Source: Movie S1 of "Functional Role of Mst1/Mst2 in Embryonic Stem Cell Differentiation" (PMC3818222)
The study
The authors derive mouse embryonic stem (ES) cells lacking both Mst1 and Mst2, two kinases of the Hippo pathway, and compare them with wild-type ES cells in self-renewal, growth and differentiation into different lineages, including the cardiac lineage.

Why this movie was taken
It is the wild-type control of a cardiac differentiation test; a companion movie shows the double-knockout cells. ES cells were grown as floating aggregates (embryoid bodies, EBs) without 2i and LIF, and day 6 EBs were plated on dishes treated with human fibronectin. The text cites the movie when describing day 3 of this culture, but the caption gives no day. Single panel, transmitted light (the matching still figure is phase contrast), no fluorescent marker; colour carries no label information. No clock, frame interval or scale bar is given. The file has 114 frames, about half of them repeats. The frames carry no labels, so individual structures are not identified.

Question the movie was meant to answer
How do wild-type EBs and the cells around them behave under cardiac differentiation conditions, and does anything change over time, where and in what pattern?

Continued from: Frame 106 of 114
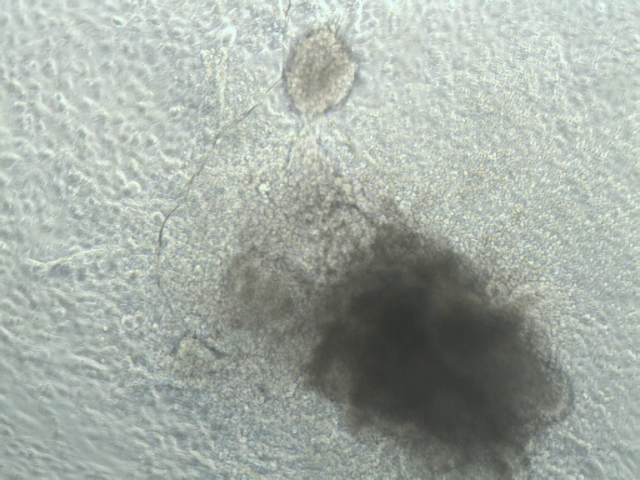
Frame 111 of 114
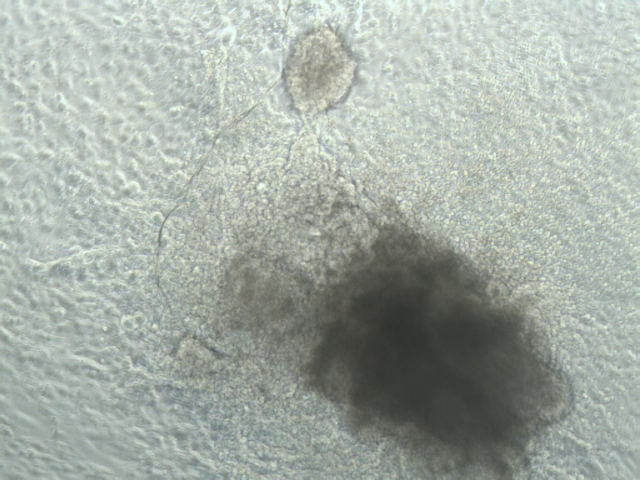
The mound beside the EB core relaxes, essentially completing the fourth contraction cycle. It holds its dark, creased shape until the image is next renewed. By the current frame its upper part has lightened, the crease along the core's border has broken up, and the bright speck has moved outward. The strands tighten into their crossing neck and the compact aggregate shifts away from the core. The core's opposite edge is slightly displaced, as it was toward the end of the earlier beats.

This beat is seen in two successive renewed images, an early one and a fuller one, where the third was seen in one. Both fit the same contraction lasting between one and two image intervals, roughly 6 to 11 file frames, so there is no evidence that this one was prolonged. The release brings the mound back close to rest by the next renewed image, as expected once calcium is cleared and crossbridges detach.

Four reversible pulls in the same region, at similar intervals, strongly favour a spontaneously beating cardiomyocyte patch in this wild-type culture. Cardiac markers or calcium imaging would be needed to confirm its cells.

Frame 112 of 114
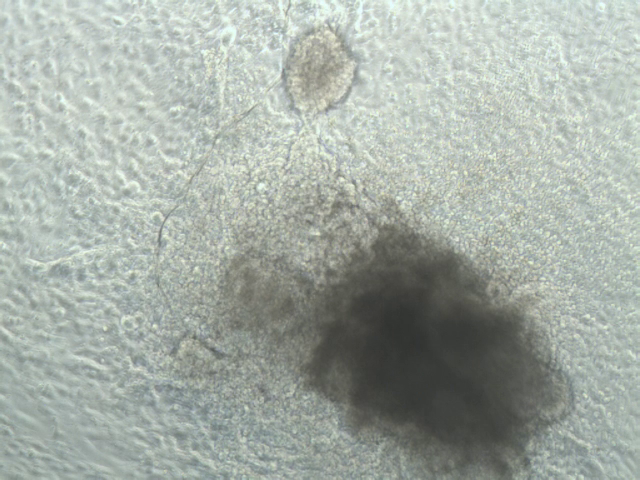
The mound beside the EB core and the tissue bridge stay relaxed after the fourth contraction. The strands keep their crossing neck, and the bright speck on the mound's flank, the compact aggregate, the curved line and the lump on the far flank all hold their places. The faint change in grain over the outgrowth comes without displacement, so it is probably compression rather than tension.

This step repeats the image in which the release was first seen, so it adds no new moment of the beat. If cardiomyocytes drive the beat, they are probably back in diastole, with cytosolic calcium low and stretched neighbours and matrix near their resting length. At the last two intervals, a fifth pull would be due roughly 5 to 20 file frames from now, after the movie ends, so silence in the remaining frames would not count against the rhythm.

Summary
An ES-cell-derived embryoid body (EB) has attached to fibronectin and spread into a cell sheet around a thick, opaque core. Strands link a granular mound beside this core to a compact aggregate. The mound and strands pull together and recoil four times: beginning faintly around frame 12 and clear at 17, with return by 23; onset by 45, mostly released by 50 and settled by 56; onset at 72, released at 78; and onset by 100, deepening at 106, released at 111. A second region on the EB's far flank, between a raised lump and the core, contracts at frames 6 and 67, each time before the mound, and lets go as the mound pulls (17, 72). Between pulls the tissue rests at nearly the same shape (frames 40, 65, 94), while the flat outer cells stay still.

This fits two patches of coupled cardiomyocytes. As known from other work, action potentials admit calcium, the sarcoplasmic reticulum releases more, actomyosin shortens and gap junctions synchronise the cells; calcium reuptake then lets stretched neighbours and matrix restore the shape. Voltage, calcium and cell identity were not imaged.

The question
The movie answers it partly. In this wild-type culture the mound and its strands contract repeatedly and the far flank contracts twice, while the flat outer cells show no contraction. Frames 5–17, 45–50, 66–78 and 100–111 show it best. The image is renewed only every five or six file frames, about 21 moments in all. The mound's clear onsets lie about 22–33 file frames apart after the second beat, compatible with a roughly regular beat, but without a clock no rate follows, and holds and speeds within a beat are not resolved. Spontaneous, reversible beating strongly supports cardiomyocyte differentiation without proving cell identity. The opaque core could hide other beating cells. In the companion double-knockout movie, two EBs and their surroundings show no such movement. This agrees with other work reporting impaired cardiac differentiation in Mst knockout ES cells (PMC7367178), but one movie per genotype says nothing about efficiency.

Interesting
First, the far flank contracts before the mound's first and third beats but not before its second and fourth. This could be a two-to-one block between coupled patches or a slower, independent pacemaker; several contracting foci per EB are known from other cultures (PMC6311720). The two flank pulls are clear and match each other closely, but the alternation rests on only two and a brief pull between images could be missed. A longer, faster recording with a voltage or calcium dye at both sites would test it.

Second, the aggregate is drawn toward the core during pulls (frames 45, 72, 100), while the tissue converges on the mound's upper part. It is probably passive cargo loading the beating mound through the strands. The movement is clear, the passivity moderately so; cutting the strands during calcium imaging would test it.

Third, movement within the beat may be ordered. The strands and aggregate move early, the mound's sides reach full shortening later (100, then 106), and as the mound lets go the strands and the core's opposite edge are still displaced (50). This could be excitation spreading through the tissue or passive mechanical delay. Confidence is moderate, because the order is pieced together from sparse images of different beats; fast imaging of motion and calcium together would separate the two.

